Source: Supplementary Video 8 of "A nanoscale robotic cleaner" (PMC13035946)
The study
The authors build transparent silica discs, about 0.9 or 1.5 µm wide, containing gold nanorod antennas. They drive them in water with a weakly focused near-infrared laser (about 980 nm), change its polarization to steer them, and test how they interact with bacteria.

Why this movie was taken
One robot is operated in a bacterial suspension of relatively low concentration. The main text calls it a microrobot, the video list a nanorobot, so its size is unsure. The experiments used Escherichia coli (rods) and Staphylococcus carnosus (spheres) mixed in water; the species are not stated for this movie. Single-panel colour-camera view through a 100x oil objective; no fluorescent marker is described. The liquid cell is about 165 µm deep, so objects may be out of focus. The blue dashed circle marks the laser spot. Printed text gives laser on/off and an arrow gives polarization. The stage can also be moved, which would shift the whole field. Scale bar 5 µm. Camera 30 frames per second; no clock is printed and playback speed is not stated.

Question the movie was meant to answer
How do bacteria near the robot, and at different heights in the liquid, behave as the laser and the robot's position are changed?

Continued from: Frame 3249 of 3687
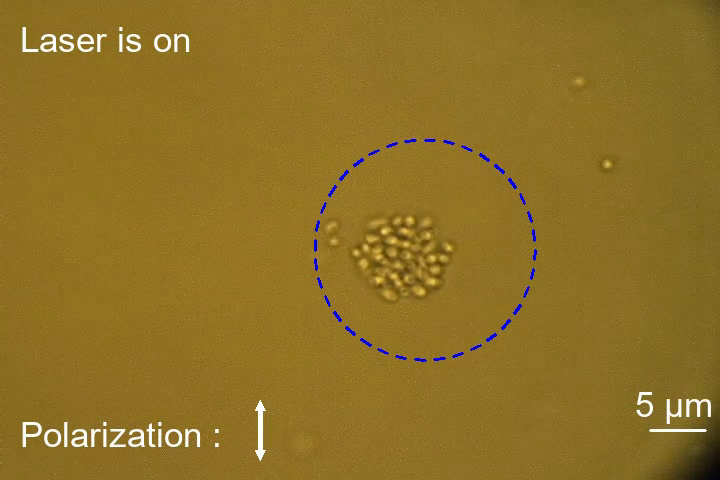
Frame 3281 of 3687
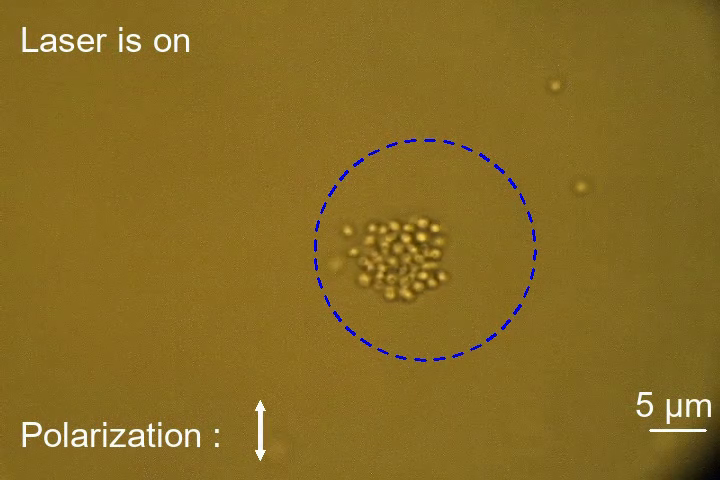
The lit system pulls its two loosened edge cells back toward the group, showing that its attraction reaches beyond direct contact. In about the first 0.4 s at real-time playback, both move 1-1.5 µm inward, while the raft shifts nearly 0.7 µm toward the spot's centre and distant cells barely move sideways. Those distant cells then drift about 2 µm the opposite way. The raft yields less than 1 µm and both edge cells hold their ground; the lower nearly touches the raft, and the upper stays about 1 µm off. This strengthens the case for reversible detachment.

A blurred cell appears just outside the same edge and moves almost 1 µm inward against the drift, becoming clearer. It may be a recruit from another height, but it has not joined.

About 40 cells remain. Many outlines turn from elongated to round, probably as rods tilt end-on, although a focus change may contribute. Such quick reversal again argues against rigid adhesion.

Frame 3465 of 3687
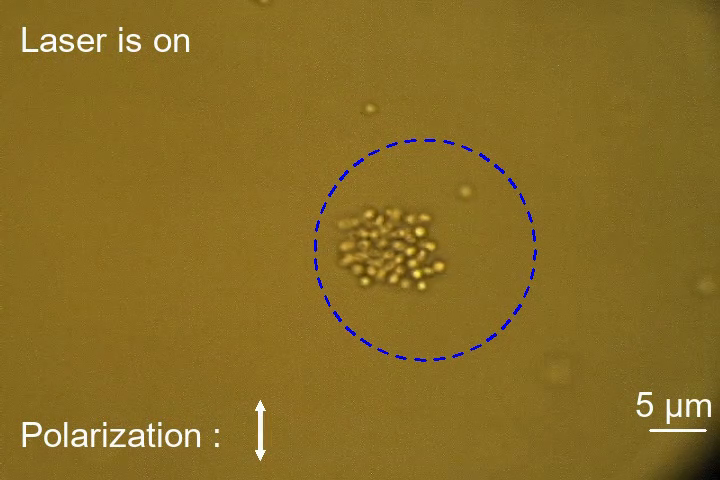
The lit system completes its latest recapture, then keeps its group confined through two bouts of drift. Within about 1 s at real-time playback, the two loosened edge cells rejoin the raft. The blurred possible recruit seems to reach the same edge, though crowding hides its exact fate. Isolated cells then drift sideways by about 10 µm in 1.4 s, in three jumps and probably through stage movement. The raft yields 1.5-2 µm to each jump, partly recovering between the first two, and ends about 3.5 µm back, near the spot's margin. Over the next 3 s it returns more than 3 µm while the outside cells are nearly still, which is clear evidence of a restoring pull.

The final bout moves outside cells 4-5 µm in 0.25 s. The raft goes 3.5 µm with them, and has already recovered nearly 2 µm by the end.

A blurred cell above the raft ends about 4 µm from its edge, not yet captured. It moves less in all than the sharper cell beyond it. A different height with slower flow, or an opposing local current, could explain this lag. The raft's 40-50 members continue to tilt and rearrange, without clear loss.

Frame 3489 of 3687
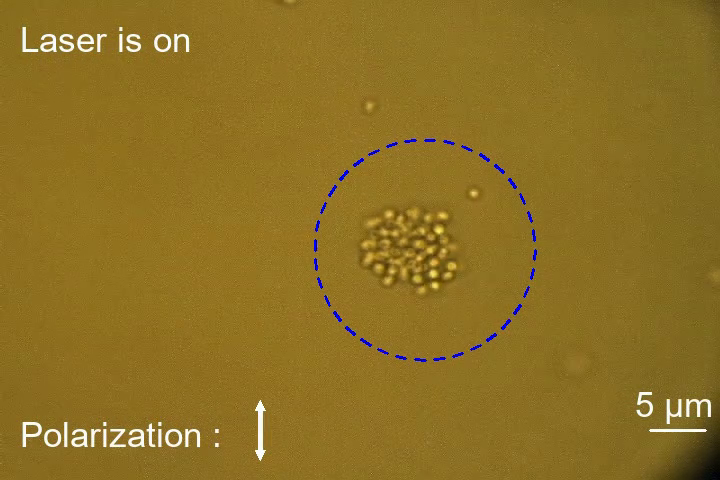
The captured bacteria continue the recoil that began after the last jump of their surroundings, with some help from a shared drift. In 0.8 s at real-time playback, the raft shifts about 1.5 µm toward the spot's centre, as steadily as it did just before, when outside cells were still or moving slightly the opposite way. Isolated cells beyond its upper, lower and far sides drift 0.5-1.5 µm the same way, while the far cell above the spot ends almost where it began. The shared movement is thus uneven and on average smaller than the raft's, so drift, probably from the stage, explains part of the return and the restoring pull the rest.

The raft also tightens slightly, from about 9.3 to 8.6 µm long, as its trailing edge advances more than its leading edge. Inward attraction or relaxation after the last jump could do this. The blurred cell near the raft sharpens, so it has probably changed height, and its gap narrows from about 4 to 3.4 µm. The raft closes that gap; the cell itself moves slightly away and is not yet captured. No member is clearly lost.

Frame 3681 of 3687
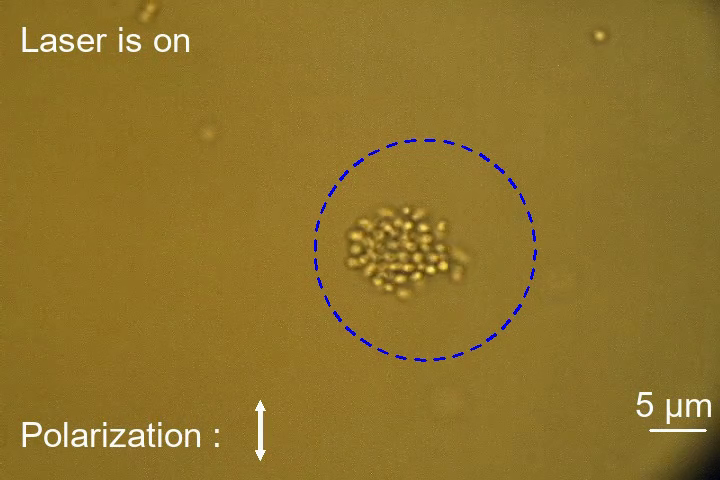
The lit system captures the neighbour that had stayed free, delivered by the strongest drift in this stretch. At real-time playback, isolated cells on both sides of the raft move 11-12 µm the same way in about 2 s, most likely through stage movement, while the raft yields only about 4 µm, reaching the spot's margin. The nearby free cell first travels with the drift, which carries it alongside the raft's upper edge, then closes on that edge and stops there. It afterwards moves with the raft, first outward and then back inward, while free cells go on, so it has joined the group. A cell left uncaptured a few micrometres away was therefore only waiting to be brought closer.

As the drift fades, the raft recoils about 2 µm, then another 1 µm, and settles slightly off-centre, again like a soft tether. At the upstream edge, one or two elongated cells, probably rods, lag and blur; one separates slightly, then sits against the raft again. About 40-50 members remain distinct at the end, still confined by reversible attraction rather than visible adhesion. The robot itself cannot be picked out in the crowd.

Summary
The lit system acts as a reversible collector of bacteria. A light-driven robot swims out of a bacterial cloud, non-swimming-looking rods and round cells gather around it in a loose raft, and cells delivered by drift join. Heat from the robot's gold, driving thermophoresis or flow, is the likeliest cause; optical forces could contribute. Times assume real-time playback.

With the laser off (3-8 s), a cloud of thirty or more cells, probably left from earlier illumination, shows only thermal motion and shared stage shifts. When the laser comes on at 8 s, a dark dot, almost certainly the robot, runs about 10 µm in 0.7 s across the polarization and stalls inside the spot. About ten cells meet it by 10 s, and about 20 by 17 s. Drift then brings in more: over 30 by 55 s and about 40 by 70 s, with little growth later. Throughout, the raft is carried 1-5 µm by sudden shifts of its surroundings and returns within a few seconds, like a body on a soft tether. Edge cells detach and rejoin several times (70-73 s, 103-110 s). At 123 s, some 40-50 distinct cells remain.

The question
Partly answered. Lit, nearby bacteria of both shapes move inward and stay confined (frames 239-521). When the surroundings shift, the raft mostly stays while free cells pass, and it recoils while they stand still (1002-1030, 2591-2605, 3354-3438). It gains cells mainly from upstream (582-617, 1282-1520, 1996-2038, 2864-2906). Cells passing some 15 µm away escape, but two lingering within about 8 µm of the edge (2825, 3465) are captured within 3 s, so distance and delivery by drift seem to matter most.

Height is less clear. Several blurred cells sharpen as they join (1009-1044, 1492-1520), suggesting capture between levels, but defocus gives no measured depth. The robot is visible alone only in frames 246-302 and is then lost among cells. No robot-free control is shown, so its role apart from the beam is unresolved. This movie ends lit; in the companion capture movie (Supplementary Video 5) the cluster disperses within seconds of laser-off, which supports reversibility.

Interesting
The cleaner may be steered by thrust as well as held by light. Free cells stream mainly at right angles to the polarization, apart from one sideways episode (1933-1996), and the bare nanorobot of Supplementary Video 2 also moves mostly at right angles to its polarization. The stage may therefore be following a swimming robot. Yet the loaded raft keeps returning to a rest point 1-2 µm off the drawn centre under both polarizations, so a restoring pull also acts. Confidence is moderate; logging stage position would separate the two.

Captured rods may stand on end. The initial cloud holds many elongated outlines (97), but the early raft looks mostly round (825, 1201). Flow, crowding or optical torque could tilt rods, though preferential capture of cocci or focus changes could mimic this. Confidence is moderate to low. Species-specific fluorescence with 3D imaging would decide.

The bacteria crowd without visible adhesion, swapping places and rejoining after detachment (2122-2178, 3130-3281). The authors' supplement attributes trapping partly to thermophoresis and the spacing to electrostatic repulsion. In another heated gold system, convection gathers *E. coli* from afar and thermophoresis acts within about 10 µm [PMC8367256], a range close to that seen here. Confidence is fairly high for weak binding, lower for the mechanism; varying power and salt would test it.

No clearly followed rod swims, even outside the light. Non-motile cells may be easier to capture. Comparing motile and flagella-less *E. coli*, with viability staining after capture, would test this and heat damage, which laser-heated graphene oxide can inflict on *E. coli* [PMC8901786].

